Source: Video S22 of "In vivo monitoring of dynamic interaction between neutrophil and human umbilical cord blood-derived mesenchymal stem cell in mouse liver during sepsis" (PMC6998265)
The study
The authors inject human umbilical cord blood-derived mesenchymal stem cells (hUCB-MSCs) into a tail vein of mice, with or without later lipopolysaccharide (LPS) to induce sepsis, and film host cells and injected cells in the liver of live, anaesthetised mice by two-photon microscopy.

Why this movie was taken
It is the hUCB-MSC-only condition (no LPS) of a four-condition set in CX3CR1-GFP+/− mice; the others are control, LPS only, and hUCB-MSCs plus LPS. Green: CX3CR1-GFP cells, which the authors identify here as hepatic stellate cells. Red: hUCB-MSCs labelled with CellTracker CMTPX before injection. Blue: second harmonic generation, from fibrillar collagen. The paper does not explain the pale cyan-white spots or the dim brownish signal. Single panel; the methods give imaging about 30 h after cell injection, 1 µm steps over 40 µm depth, every 60 s. Printed clock 00:00:00 to 00:30:00 (30 min). Scale bar 40 µm.

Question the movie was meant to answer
What are the shape, number and movement of the green cells when hUCB-MSCs are present without LPS, and how do they behave relative to the red cells?

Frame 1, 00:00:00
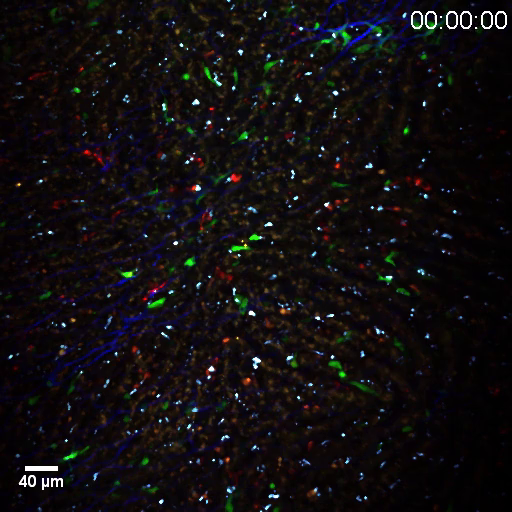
The liver lobule is built from plates of hepatocytes separated by sinusoids, the narrow capillaries where intravenously injected cells can lodge. Stellate cells normally sit between endothelium and hepatocytes, storing vitamin A and, when activated, making collagen; macrophages and monocytes patrol or line the same channels. The authors read CX3CR1-GFP cells as stellate cells, but in other work, sessile and mobile hepatic CX3CR1-GFP cells alike carried mostly monocyte and macrophage markers, though in fibrotic liver (PMC10945343), so GFP alone does not settle identity. The experiment asks whether human stem cells, without LPS, alter these host cells' shape, number or movement.

About 30 h after injection, the GFP cells are scattered singly through the parenchyma, mostly compact or spindle-shaped and roughly 10–35 µm long. A branched group lies along a thick collagen bundle, where capsule macrophages are as plausible as stellate cells. Finer collagen strands run through the tissue, probably in or just under the capsule. CMTPX signal persists as pieces mostly 4–10 µm across, much smaller than a cultured stem cell (over 20 µm, PMC3458305). In that study viable cells did not pass the lungs, so fragments or dye taken up by host phagocytes are likely here. An elongated and a curved CMTPX body each lie close beside a GFP cell, but most are some 20 µm or more from one. The dim mottling is probably hepatocyte autofluorescence; the pale spots may be stellate-cell retinoid droplets. Movement cannot yet be judged.

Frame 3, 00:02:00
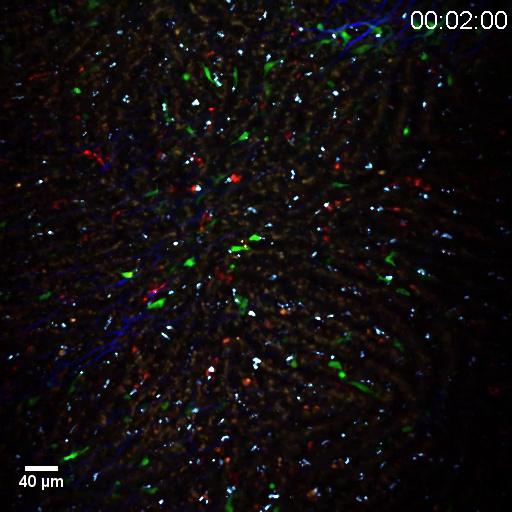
Most of the GFP cells are resident or firmly anchored on this timescale. Nearly all the brighter ones keep their outline and their place over two minutes, drifting well below 1 µm/min. In uninfected mouse liver, patrolling CX3CR1-GFP monocytes crawl along sinusoids at about 7 µm/min (PMC4072804), which makes patrolling unlikely for the majority here. Stillness fits stellate cells, but it would also fit sessile macrophages, so identity stays open.

The collagen signal falls by about 30%, and several faint GFP profiles among the strands dim with it. The imaged depth is probably sliding off the capsule, so these dimmings should not be read as cells leaving.

One possible exception is a small, faint GFP profile just below the central bright pair. By minute two it is rounder and brighter, with its centre displaced about 5 µm. It may be a motile leukocyte or a process being drawn in, although the depth change could contribute.

The CMTPX bodies also hold position, as expected for cells or debris lodged in sinusoids or held inside resident phagocytes. The elongated one has neither approached nor left its GFP neighbour, so their proximity shows no active recruitment so far.

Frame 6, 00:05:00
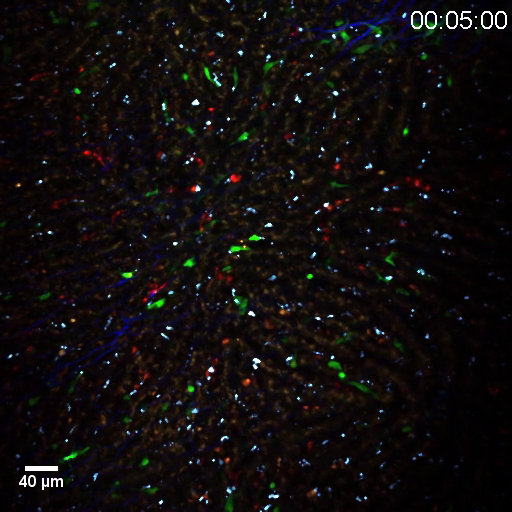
A small mobile subset of CX3CR1-GFP cells now stands out against the anchored majority, and it behaves more like leukocytes in sinusoids than stellate cells. The clearest crawler is a compact cell beside the thick collagen bundle, which stayed put until minute two and then travels along it at about 6–10 µm/min through minute five, passing the anchored branched cells. That is the pace of patrolling monocytes in mouse liver (PMC4072804).

Another cell, absent at minute two, appears right of the central pair at minute three as a body about 25 µm long. A minute later a compact cell about 7–10 µm wide lies roughly 25 µm farther along the same line, then stays put. If they are the same cell, it probably slid through a sinusoid, rounded up and arrested, although motion during the z-stack could have stretched its outline.

A third cell emerges faintly in the lower parenchyma, then shifts several µm while becoming brighter and rounder, perhaps entering from another depth. The small cell below the central pair keeps reshaping and has moved about 6 µm since minute two, making focus change alone less likely.

The CMTPX bodies stay lodged, and no mobile cell stops against one, so recruitment to stem-cell material is not shown.

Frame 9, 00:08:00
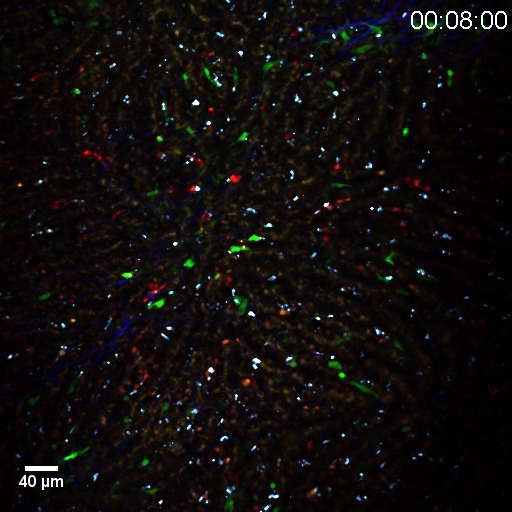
The mobile CX3CR1-GFP cells behave as transient visitors, consistent with leukocytes pausing in sinusoids. The compact cell right of the central pair holds still through minute six, shifts about 10 µm while shrinking and dimming at minute seven, and is gone at eight, so its arrest lasted only a few minutes. The lower newcomer vanishes between minutes five and six, and the crawler on the collagen bundle, after about 28 µm in four minutes, fades at minute seven. All probably re-entered flow or left the imaged depth. A round cell appears in the upper left parenchyma by minute seven and stays, and another in the upper right parenchyma at minute eight, so there is turnover without clear accumulation.

The small cell below the central pair travels about 15 µm, mostly in the first minute, then slows and rounds up against a cluster of CMTPX bodies. This is the first candidate encounter with stem-cell material. It could be contact or sampling of debris, but cells at different depths could also overlap in projection, and one arrival does not show attraction.

The anchored GFP majority and the CMTPX bodies remain in place.

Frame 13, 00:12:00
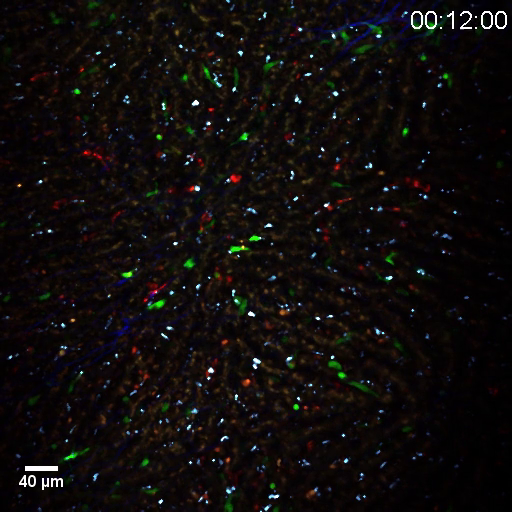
The liver keeps exchanging a few CX3CR1-GFP visitors while its anchored population stays put. A round cell about 7 µm across, absent at minute nine, is parked in the lower parenchyma by minute ten and has barely moved since. An arrival within one frame followed by arrest suggests a leukocyte delivered by sinusoidal flow, though entry from another depth is possible. It sits about 12 µm from small CMTPX bodies, but its smooth outline shows no process reaching for them, so chance lodging in the same channel is as likely as attraction. A fainter cell also emerges to the lower right of the central pair and shifts about 6 µm.

The small cell at the CMTPX cluster backs off about 5 µm by minute ten, rounds up, then dims and lies against the cluster again at minute twelve. Lingering and reshaping fit local probing, but the dimming could mean a depth change, and no CMTPX material visibly moves or disappears into it. Uptake is therefore not shown.

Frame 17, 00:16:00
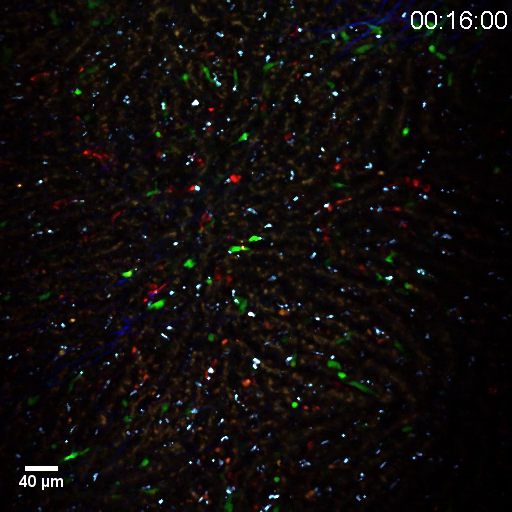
A CX3CR1-GFP cell settles against stem-cell material, the clearest apposition so far. A faint GFP profile touches a small CMTPX body in the right-hand parenchyma at minute thirteen, and from minute fourteen a bright, round cell sits on its edge, with overlapping signal where they meet, and stays through minute sixteen. The CMTPX body neither moves nor shrinks. A monocyte or macrophage sampling debris would look like this, but cells stacked in depth could too, and uptake is not visible.

At least one visitor is crawling rather than simply lodged. The round cell in the lower parenchyma, which looked parked at minute twelve, elongates and shifts about 13 µm by minute thirteen, pauses, then returns almost to its starting point by minute sixteen. Reversal argues against passive carriage by flow and fits patrolling, which in mouse liver sinusoids is also independent of flow direction (PMC4072804).

The small cell at the central CMTPX cluster pulls away by about 10 µm, mostly after minute fourteen, while the cluster looks unchanged. If they did touch, the contact was temporary.

Turnover continues: a dim round cell appears in the lower central tissue at minute fifteen and stays, and near the collagen bundle round profiles come and go. Most anchored GFP cells and the CMTPX bodies hold position, without general gathering around stem-cell material.

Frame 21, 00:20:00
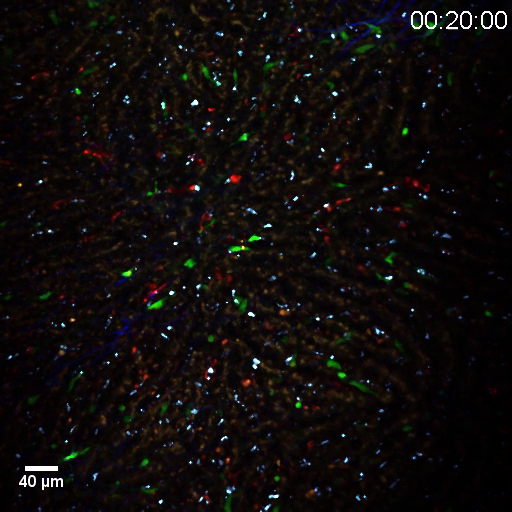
Two CX3CR1-GFP cells stay near stem-cell material while other visitors come and go. The cell against the CMTPX body in the right-hand parenchyma remains beside it through minute twenty, now seven minutes or so, although it dims at the end. At minute nineteen a second bright GFP body lies just next to it and is gone a minute later; this could be another leukocyte pausing or part of the first cell moving. The CMTPX body keeps its place and its signal, so contact is prolonged but uptake is not shown.

The small cell near the central CMTPX cluster has not left the area. It dims and backs off to about 15 µm from the cluster by minute twenty, with the cluster unchanged, which fits a local search better than feeding.

Elsewhere departures are more obvious than arrivals. The round profiles near the collagen bundle and one in the upper parenchyma have gone, either into flow or out of the imaged depth. Farther right, a compact cell appears at minute eighteen, shifts about 5 µm, and is gone at twenty. Another appears some 65 µm away at that point; if it is the same cell, flow probably carried it, since that is too fast for crawling.

The crawler in the lower parenchyma moves only about 5 µm. The anchored GFP majority and CMTPX bodies stay put.

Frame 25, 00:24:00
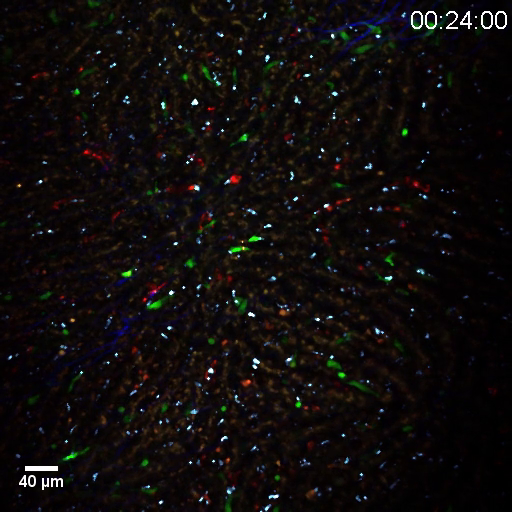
The longest meeting between a CX3CR1-GFP cell and stem-cell material ends without visible uptake. The cell beside the CMTPX body in the right-hand parenchyma elongates at its edge at minute twenty-two and is gone at twenty-three, after roughly nine minutes. The CMTPX body is left in the same place, with about its earlier size and brightness, which fits inspection or chance lodging better than engulfment.

Elsewhere turnover continues without accumulation. A round cell settles left of the collagen bundle's lower strands by minute twenty-two and then shifts several µm. Another lodges in the lower parenchyma at minute twenty-one, while the distant right-hand visitor is gone. Arrival followed by arrest again suggests leukocytes in sinusoids, though depth changes could contribute. The earlier crawler now stays within a few µm, so its movement is intermittent, and the small central cell stays faint, about 15 µm from its CMTPX cluster.

Just up and left of the central pair, a GFP profile already beside a curved CMTPX body becomes brighter and longer. An anchored GFP cell beside the elongated CMTPX body also begins to send out a faint, thin extension that runs alongside that body rather than into it. Both may be resident cells reshaping along lodged material, but a focus change or overlap in depth could look similar. Both CMTPX bodies keep their shape.

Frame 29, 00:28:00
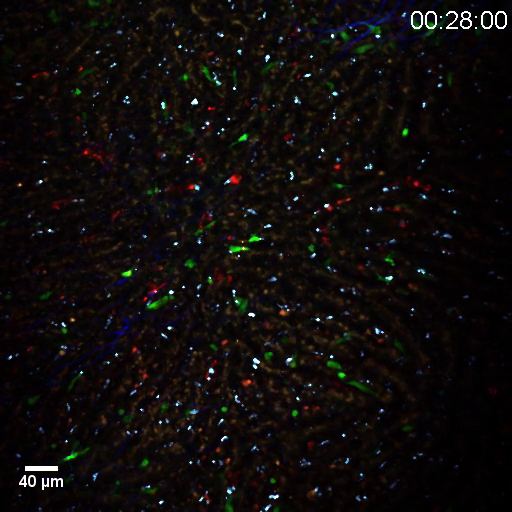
An anchored CX3CR1-GFP cell lengthens beside stem-cell material while the mobile visitors alternate between pausing and crawling. The anchored cell next to the elongated CMTPX body stretches from about 26 to 37 µm between minutes twenty-four and twenty-eight, its body fixed and its extension parallel to the CMTPX. Process movement from a still cell body is known for resident CX3CR1-GFP cells in mouse liver, at about 1 µm/min in health (PMC10945343); a second cell sliding in at the tip would explain the faster growth here.

Among the visitors, the crawler in the lower parenchyma stays put until minute twenty-five, steps about 8 µm by minute twenty-six, then only creeps, moving away from the nearby small CMTPX bodies. The long-parked dim cell in the lower central tissue shifts about 9 µm toward a small CMTPX body at minute twenty-six, then draws back a little without clear contact. A new cell appears near it by minute twenty-seven and shifts about 10 µm in the next minute. Another compact cell appears right of the central pair at minute twenty-eight.

The small cell near the central CMTPX cluster rounds up, brightens and moves about 5 µm closer by minute twenty-five, then holds roughly 10 µm short. The GFP profile beside the curved CMTPX body thins and dims again, favouring a reversible shape or depth change. Uptake is not visible, and the CMTPX bodies stay in place.

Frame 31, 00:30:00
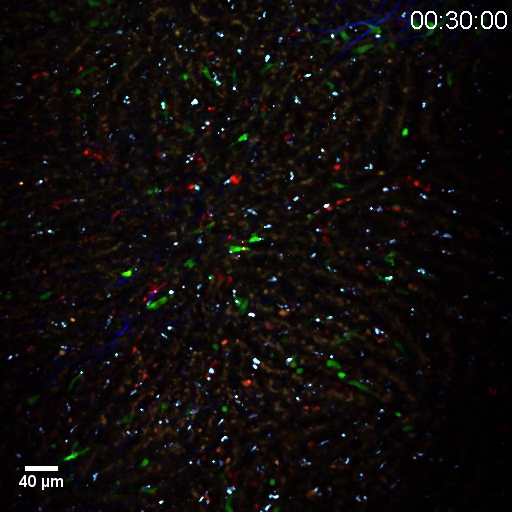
The liver ends the half hour with its anchored CX3CR1-GFP cells still in place and a small, changing set of visitors. Several visitors leave. The round cell near the small CMTPX bodies in the lower parenchyma, probably the earlier crawler, is gone by minute twenty-nine, as is the one left of the collagen bundle's lower strands. The newer cell in the lower central tissue holds until minute twenty-nine, then vanishes as a round one appears about 40 µm away. If they are the same cell, flow probably carried it, since crawling is slower.

The compact cell right of the central pair also leaves as a fainter profile appears roughly 20 µm from an elongated CMTPX body, without visible contact. The small cell near the central CMTPX cluster dims and moves a few µm closer again without clear contact. The anchored cell that had lengthened shortens from about 37 to 31 µm, so that extension was partly reversible.

Overall, this movie shows leukocyte-like traffic, local lingering and one apposition of about nine minutes, but no gathering around stem-cell material and no visible uptake. Whether hUCB-MSCs altered this behaviour requires a matched control.

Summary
Sinusoids carry blood between hepatocyte plates and can hold lodged cells. Here they contained an anchored CX3CR1-GFP population, a few mobile GFP cells and persistent CMTPX-labelled material. Most GFP cells, compact, spindle-shaped or branched, kept their places for 30 minutes (median shift about 1 µm), consistent with stellate cells or sessile macrophages. Small, mostly round cells, probably monocytes, came and went. One crawled 28 µm along the collagen bundle at minutes 2–6; another paused right of the central pair at 4–6 and was gone by 8; a third moved about 13 µm by minute 13 and nearly returned by 16, suggesting active crawling rather than carriage by flow. A small cell reached the central CMTPX cluster near minute 8, withdrew after 14 and stayed within about 20 µm to the end. Another sat against a CMTPX body at minutes 13–22, then left it unchanged. An anchored cell beside CMTPX material lengthened from about 26 to 37 µm at 24–28 and partly shortened by 30. CMTPX bodies stayed lodged, without visible uptake. Collagen signal falls by about half in five minutes while the pale spots and CMTPX do not, so the imaged depth probably left the capsule, and some apparent departures are focus changes.

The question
The movie answers partly. Without LPS, roughly 45–60 GFP profiles are visible, mostly compact or spindle-shaped, with some branched. The visible number drops by about a fifth, mainly among faint profiles as collagen dims in the first minutes, so a true loss of cells is not shown. Most are stationary; a small subset crawls, pauses or disappears. Two cells linger at or near CMTPX bodies for minutes, but close neighbours are no commoner than chance placement would give, and no body is visibly carried off. In the paper's engulfment example (Video S13), CMTPX signal instead sits inside the GFP cell and moves with it. The movie cannot establish that every GFP cell is a stellate cell or that projected contacts are real. The paper's control (Video S19) also has compact GFP cells crawling up to about 14 µm/min, so crawling does not require stem cells. That field shows almost no collagen and few branched cells, so differences in number or shape may reflect imaging depth rather than treatment. The effect of sepsis requires both LPS movies.

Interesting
First, the GFP population looks mixed: anchored cells alongside mobile ones about 7–10 µm wide. I am fairly confident of two behaviours, less so of two lineages. In other work both kinds were mainly monocytes and macrophages, though in fibrotic liver (PMC10945343), and Ly6C-low monocytes patrol liver sinusoids (PMC4072804). The branched cells by collagen resemble those the authors call LCMs, probably liver capsular macrophages, in Video S17. Desmin, F4/80 and Ly6C staining, with a vascular dye during imaging, would test this.

Second, CMTPX pieces are mostly 4–10 µm across and barely move. They are probably fragments, or dye held in host phagocytes, since viable stem cells did not pass the lungs in another mouse study (PMC3458305); confidence is moderate. A human nuclear antigen stain, a viability marker and macrophage labelling would separate live cells from debris.

Third, tiny spots with signal in both the GFP and CMTPX ranges persist beside the central GFP pair (0–30 minutes). Similar spots, some within GFP cells, appear in Video S18, which shows no detectable CMTPX bodies, so autofluorescence such as lipofuscin is more likely than ingested stem-cell material. Spectral imaging and single z-planes would confirm this.

